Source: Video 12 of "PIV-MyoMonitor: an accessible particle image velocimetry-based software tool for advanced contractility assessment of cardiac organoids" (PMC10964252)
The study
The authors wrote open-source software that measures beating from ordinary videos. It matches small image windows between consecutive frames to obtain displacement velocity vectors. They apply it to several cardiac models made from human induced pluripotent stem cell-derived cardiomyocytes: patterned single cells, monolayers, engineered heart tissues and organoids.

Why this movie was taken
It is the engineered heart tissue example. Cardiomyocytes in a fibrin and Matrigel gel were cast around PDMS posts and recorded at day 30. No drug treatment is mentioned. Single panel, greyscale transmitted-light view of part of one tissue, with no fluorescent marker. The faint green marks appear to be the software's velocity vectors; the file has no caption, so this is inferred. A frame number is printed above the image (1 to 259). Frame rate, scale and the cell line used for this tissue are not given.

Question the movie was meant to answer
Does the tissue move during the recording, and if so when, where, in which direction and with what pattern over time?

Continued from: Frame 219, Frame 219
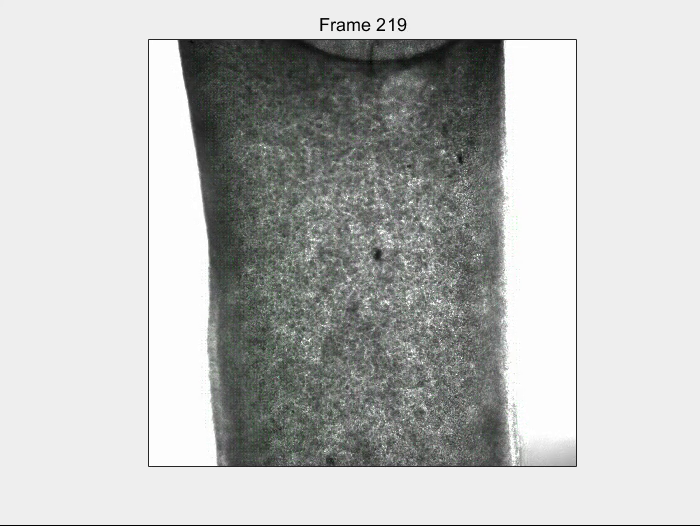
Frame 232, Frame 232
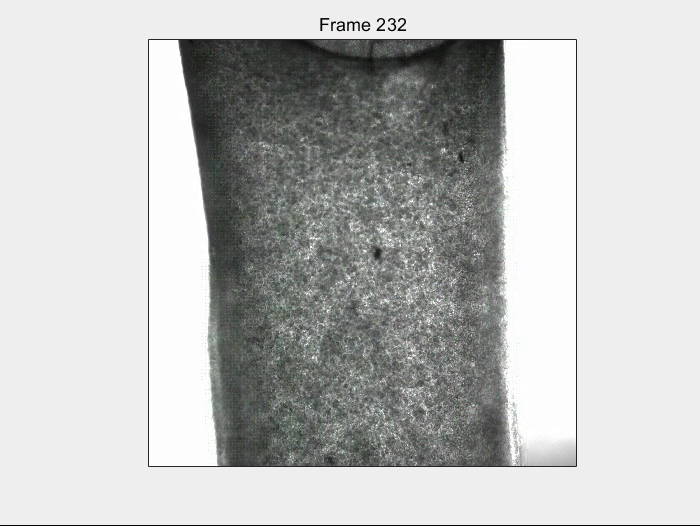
The tissue relaxes from its fifth contraction. The post edge is already returning by frame 221, passes half-way at about frame 227 and has about a quarter of its displacement left at frame 232. Both specks return by similar fractions, so the strip re-lengthens throughout the visible part. Tissue along the narrowing flank far from the post turns last, at about frame 222, and then recoils. The half-way point comes about 49 frames after the fourth beat's.

The sideways sway reaches its limit at about frame 221, when velocity marks along the narrowing flank are fading, and the opposite flank's speck is back in place by frame 232.

Calcium is probably being cleared at much the same rate each time, letting cross-bridges detach and the post recoil. The post edge travelled almost exactly as far in all five beats, within a few percent, so there is no strong–weak alternation and calcium stores probably refill adequately between beats. Full rest has not been reached; a sixth onset would be due around frame 253.

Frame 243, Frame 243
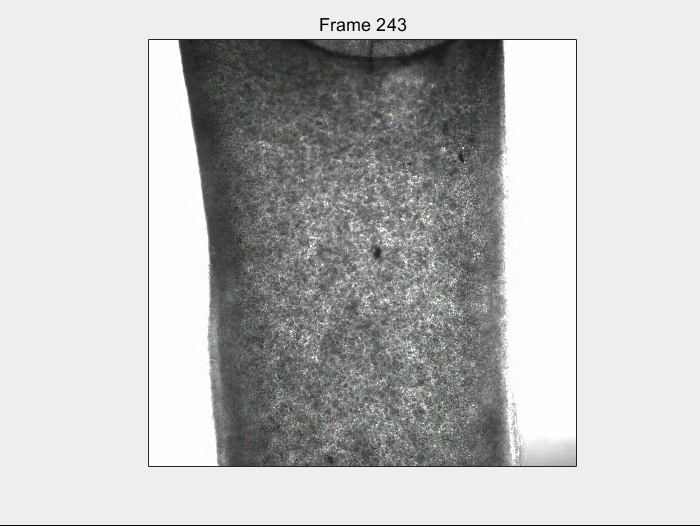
The tissue completes the slow tail of its fifth relaxation and comes to rest. The post edge gives back the last quarter of its displacement, mostly by about frame 238, and is nearly still by frame 243. The central speck is back by about frame 239. Along the narrowing flank far from the post, tissue moves about as far as the post edge, overshooting its starting position slightly before starting to creep back; velocity marks there fade with that movement. The same tail and overshoot ended the fourth beat, about 49 frames earlier.

With little net tension left on the post, calcium is probably near its resting level and few cross-bridges remain attached. The cells are probably excitable again, or nearly so, while any pacemaking group drifts toward its next threshold; that electrical activity would not show in a motion recording. There is no early extra beat in this interval, and the sixth onset is still due around frame 253.

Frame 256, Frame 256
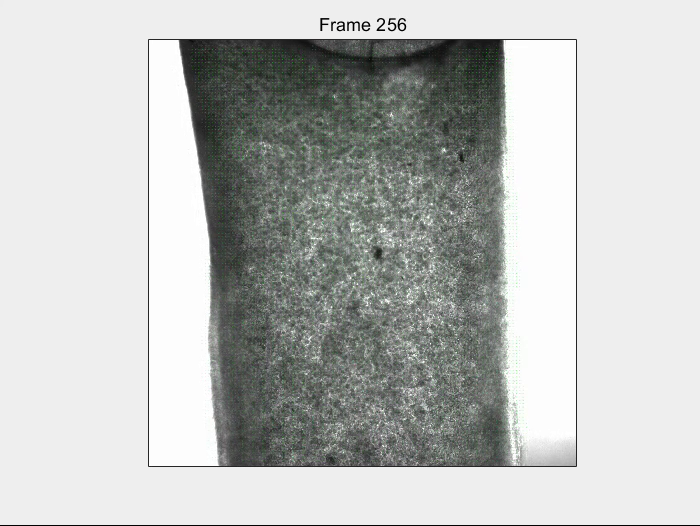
The tissue rests, then starts a sixth contraction on schedule. The post edge holds its place until about frame 254. The far tissue along the narrowing flank creeps slowly toward the strip's middle and the whole strip shifts slightly sideways before frame 249; neither is a contraction.

From about frame 254 the central speck moves toward the tissue's middle about a frame ahead of the post edge, and by frame 256 it has gone clearly farther. The part next to the post is therefore slightly stretched while tissue beyond the speck shortens. The tissue inside the narrowing flank has moved farthest, toward the midline, which fits velocity marks gathering along that flank at frame 254 before they are strong near the post at frame 256.

Shortening has begun away from the post in every beat, so this is probably a fixed feature of the strip: earlier activation there, or slack and elastic tissue that must tighten before the post yields. Six onsets about 49 frames apart indicate a steady trigger, probably a spontaneous pacemaking group or external pacing, with calcium cycling recovering between beats. The beat rate is unknown without a frame rate.

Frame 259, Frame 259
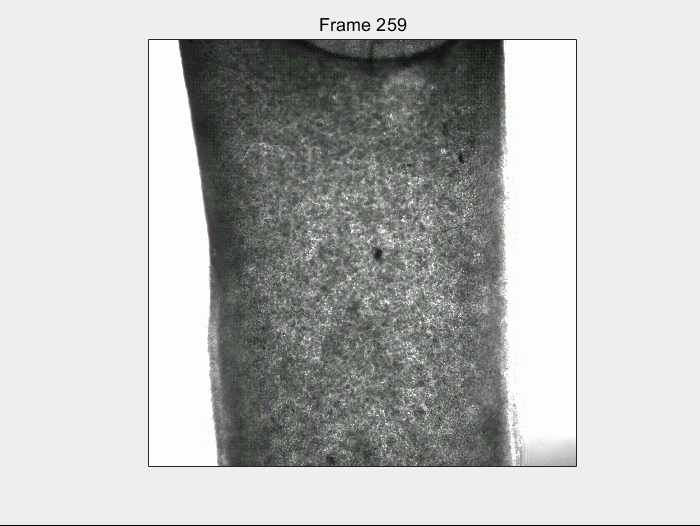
The tissue drives its sixth contraction quickly onward, confirming the onset before frame 256. By frame 259 the post edge has covered about half the distance it travelled in earlier beats, and it has caught up with the central speck. The flank speck has moved almost as far, while tissue farther from the post has moved less than half as much. Shortening so far is thus mostly beyond the central speck, and the part next to the post is only about to shorten, just as in the earlier beats. Calcium is probably still rising or high, with cross-bridges pulling against the post's growing elastic resistance.

The recording ends before this peak or its relaxation can be seen. It does answer the main question: the tissue moves in brief contractions about 49 frames apart, with the largest displacement along the strip at the post and a real sideways component on the narrowing flank. Between beats the post end is stable, while the far narrowing flank creeps slowly. That regularity suits coupled cardiomyocytes under a steady trigger, intrinsic or external. Motion alone cannot tell uneven mechanics from earlier activation, nor measure force.

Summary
This engineered heart tissue is a strip of stem cell-derived cardiomyocytes in a gel, held on flexible posts. When its coupled cells are excited, rising calcium probably lets myosin pull on actin. The strip shortens and bends the post, and as calcium is cleared the post's recoil helps stretch the strip back. Voltage, calcium and force were not recorded, so these steps come from other work.

The tissue contracted six times, with onsets near frames 8, 57, 106, 155, 204 and 254, about 49 frames apart and regular to within about a frame. In each of the first five beats the post edge moved toward the tissue's middle for about 12–13 frames, peaked near frames 21, 69, 119, 169 and 217, and returned about half as fast with a slow tail. Its travel was the same in all five, within a few percent. The sixth beat was half-way up at frame 259. No missed or extra beat, and no strong–weak alternation, occurred.

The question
Yes, the tissue moves, in brief, evenly spaced contractions separated by rest. When is answered clearly. Direction is mainly along the strip, inward then back, but the tissue inside the narrowing flank also moves toward the midline and back by an amount comparable with its lengthwise motion.

Where is answered for the visible part. Displacement is largest at the post edge (under 1% of the view's width), about three-quarters as large at the central speck and smaller farther away. Shortening itself is spread fairly evenly, at roughly half a percent of length. It starts beyond the central speck and reaches the post end a few frames later. In relaxation the post edge turns first, while tissue far along the narrowing flank turns about five frames later, recoils past its resting place and creeps back during the pause. The velocity marks flicker and some lie outside the tissue, so these statements rest on the tissue's own texture. Beat rate, speed and force cannot be obtained without frame rate, scale and post stiffness.

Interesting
First, the rhythm is very even. It could reflect one dominant spontaneous pacemaking group or external pacing; fibrin-based tissues on silicone posts made from human embryonic stem cells beat spontaneously and regularly (PMC3197640). I am confident of the regularity, but not its source. Checking the pacing record, then blocking the pacemaker current with ivabradine in unpaced tissue, would help; a persistent rhythm could still arise from calcium-driven pacemaking.

Second, in every beat the tissue next to the post is slightly stretched before it shortens (for example frames 8–10, 157 and 254–256). The cells there may be activated later, may be weaker, or may be held back by slack and the post. Confidence in the order is good, in the cause low. In cell sheets, contraction waves did not follow the electrical wave (PMC7511828), so voltage or calcium imaging with motion blocked by blebbistatin is needed.

Third, the strip sways sideways toward its narrowing flank around each peak (frames 17–27, 65–77, 114–124, 166–173 and 215–221) after that flank's tissue has moved toward the midline. In beats where the outline was followed, the strip was also slightly wider when short, as expected at constant volume. The sway repeats in all five complete beats, so it is real. Uneven fibre alignment, uneven thickness or an off-axis post could cause it. Sarcomere staining of the same tissue, and a view of both posts, would test this.

